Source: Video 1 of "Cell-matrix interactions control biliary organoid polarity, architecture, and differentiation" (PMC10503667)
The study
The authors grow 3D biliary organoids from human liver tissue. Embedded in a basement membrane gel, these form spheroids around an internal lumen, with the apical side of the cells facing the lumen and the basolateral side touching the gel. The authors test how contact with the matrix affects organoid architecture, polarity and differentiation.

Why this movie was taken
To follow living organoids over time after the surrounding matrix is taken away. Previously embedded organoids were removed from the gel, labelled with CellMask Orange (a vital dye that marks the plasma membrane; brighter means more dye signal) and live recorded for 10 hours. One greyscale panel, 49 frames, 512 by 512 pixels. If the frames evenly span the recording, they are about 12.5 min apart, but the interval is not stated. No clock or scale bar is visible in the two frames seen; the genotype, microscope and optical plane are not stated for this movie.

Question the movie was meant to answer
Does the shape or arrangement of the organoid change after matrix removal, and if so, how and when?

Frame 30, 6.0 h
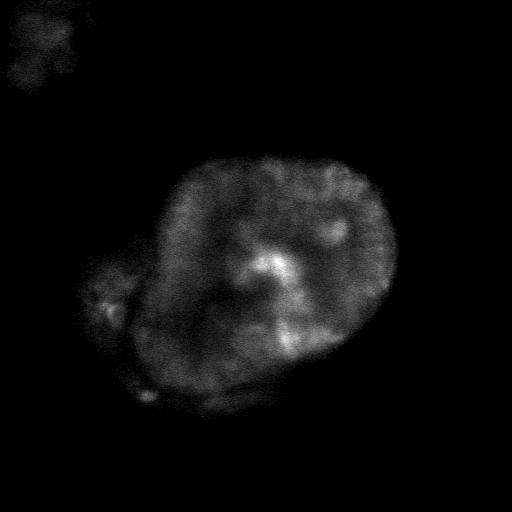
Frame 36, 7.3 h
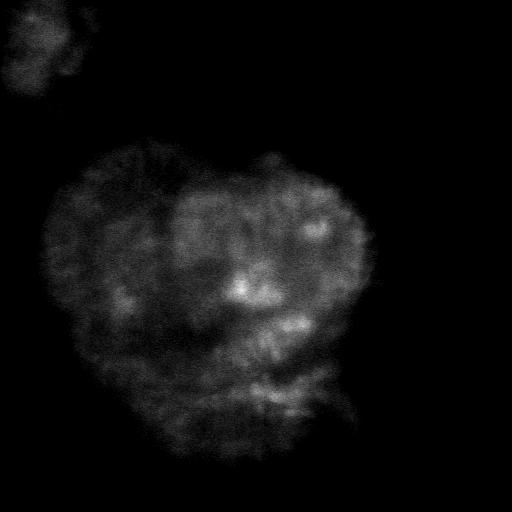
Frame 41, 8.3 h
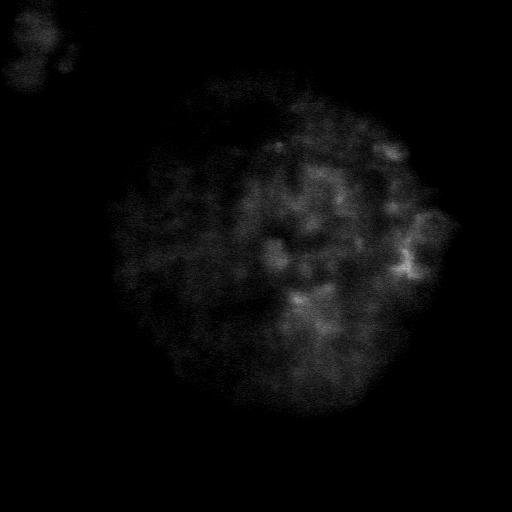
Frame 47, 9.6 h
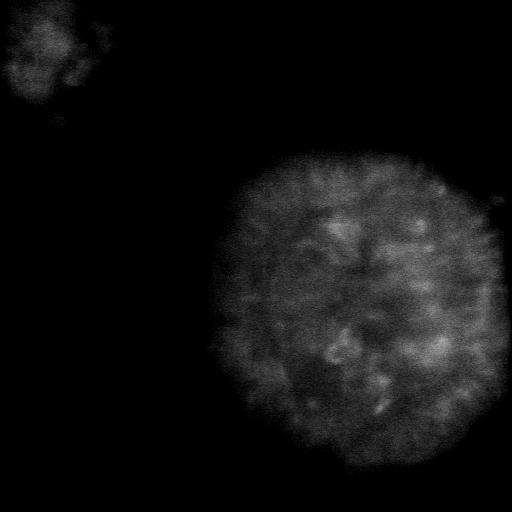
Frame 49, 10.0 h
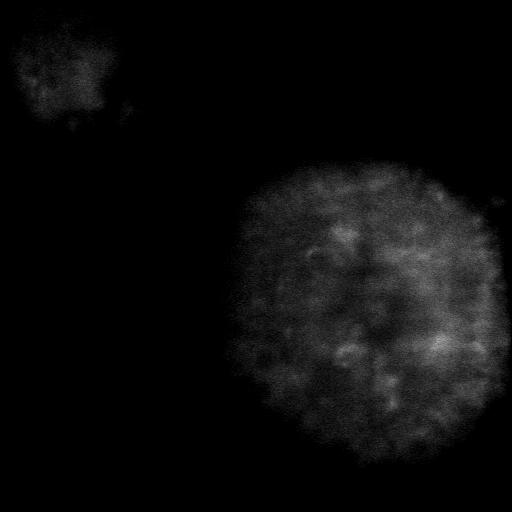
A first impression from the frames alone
The advancing margin shows layered streaks and a thin spur, suggesting active crawling rather than rolling alone. Seen: at 7.1-7.3 h elongated dye-rich streaks lie where the lower lobe meets the flatter wall, and a thin spur projects outward at 7.3 h; by 7.7 h the notch is filled. Inference: cells at a free edge may crawl over the old basal surface, using leftover laminin as a track, so enclosure would resemble epithelial spreading over its own basement membrane. Stretched cells, retracting strands or mucus could look the same.

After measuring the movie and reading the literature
Spur is real; crawling is not shown
As one bile-duct organoid turned inside out, bright streaks and a brief spur appeared at the moving edge, but the spur pointed away from the old wall and the edge's motion could not be told apart from the whole organoid rotating, so crawling is not shown.

What cannot be tested comes first. Crawling needs actin at the rim, laminin beneath it, cell tracks in three dimensions and inhibitors. None exists for this event, and the count is one organoid, one spur, one movie.

After its gel is removed, a bile-duct organoid turns inside out: a lobe appears beside the old body, enlarges, and the notch between them closes. The first reader noticed streaks and a spur at the advancing edge, and these are real. Bright bands lie between lobe and flatter wall from frame 31, most clearly at frames 34-38, although a directional-texture measure exceeds its controls only modestly and not at frame 35. The spur is absent through frame 35, faint at 36, bright at 37 and gone into a smooth outline by 38-39.

The spur is poor evidence for crawling. It is club-shaped and points into the medium, off the wall it would have to grip, and a dark slit separates the layers near the tip at frames 35-36. Bright bodies or spikes occur elsewhere on the edge. I infer an extruded cell, strand or mucus.

Motion does not decide. I first measured a 36-pixel slide against one body patch. Five patches showed that this reference was an outlier; the rim is 20-25 pixels ahead of the typical body patch. When the body is allowed to rotate, the lead of the two stable rim patches drops to 1.3 and 4.2 pixels, with leave-one-out values from -36 to +34. Sliding is thus neither shown nor excluded. The rim does not lead the lobe in a rigid fit, but the lobe itself is not uniform, and in frames 32-34 the rim moved further than unstable left-lobe tracks. These points limit my own reading of bulk eversion, held at about 0.6, with rotation or settling at 0.25 and crawling at 0.15.

The other two movies show no eversion. The source paper reports folding and eversion in this movie and laminin inside finished organoids; its opened figures compare end states. The crawling mechanism is already proposed for MDCK spheroids, where alpha6beta4 and laminin are required, and whole-unit eversion is known in enteroids.

Conclusion: observation confirmed in one organoid; crawling undetermined; little is left as new.

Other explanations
Cause of the notch closure:
1. Rotation or settling of an already folded organoid through one optical plane, as main cause: about 0.25. For: body rotation of about -8 degrees accounts for the rim's lead; the lobe first appears as a detached blob; the organoid later drifts over 100 px in x. Against: the rotation is poorly fixed (leave-one-out -20 to +5 degrees), body residuals are large (17 px rms), and left-lobe patches deviate by 30-52 px from body rotation, so the whole is not one rigid object in this plane.
2. Active crawling of the rim over residual or new laminin: about 0.15. For: rim 20-25 px ahead of body before rotation is allowed, and ahead in frames 32-34; laminin lies inside finished organoids; MDCK eversion needs alpha6beta4 and laminin. Against: excess of 1-4 px once rotation is allowed, no lead over the lobe, spur off the track, slit near the tip.
The spur alone: extruded cell, debris or mucus about 0.6; retracting strand or stretched cell about 0.3; leading protrusion about 0.1. For debris: club shape, brief, bright bodies or spikes at other edges (frame 28 left, 37-39 top, 42-43 right). Against: it stays attached and merges rather than floating off.

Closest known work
Nearest: PMC13405224 (opened, passages). MDCK spheroids: alpha6 or beta4 loss or lack of laminin blocks Rho-driven eversion; 4 of 5 wild-type and 0 of 9 alpha6-knockout cysts everted after ablation; its model is a potential collective migration across laminin. Same: the reader's mechanism. Differs: dog kidney cells in gel, with perturbations; here human biliary, gel removed, no perturbation.
PMC6391775 (opened, passages): human enteroids evert as a unit after matrix removal, with time-lapse. Same kind of event; gut, adhered to BME in the time-lapse.
PMC4149355 (opened, passages): MDCK sheets under collagen fold from the edge and migrate inward, slowed by integrin-beta1 or Rac1 inhibition. Differs: flat sheets between gels.
PMC9081652 (opened, passages): reversed intestinal organoids; no eversion time-lapse in the passages.
PMC10541472 (not available): surface-energy eversion model, known only as cited in PMC13405224.
Left as new: only the spur and streaks in one biliary organoid, without a shown meaning.

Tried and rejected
Withdrawn from my first report: 'the lobe slides as a block along the wall', because the reference patch was an outlier, rotation removes the rim's lead and lobe patches are not uniform.
Noise or display scaling as the cause of the spur: rejected (0.0 to 84.8 in the box). Stage drift over frames 34-38: rejected, neighbour moved (1,-2) px.
Not relied on: structure-tensor coherence; the residue detector, which missed the visible spur at frame 37; the detached-body count, which missed bodies visible by eye; rim patch 2 and lobe patch at (430,200), unstable. An upper-edge comparison (180 to 110 px at column 220, frames 35-39) is not used as a control because a bright body contaminates nearby columns. No speed is given, as pixel size and interval are uncertain.

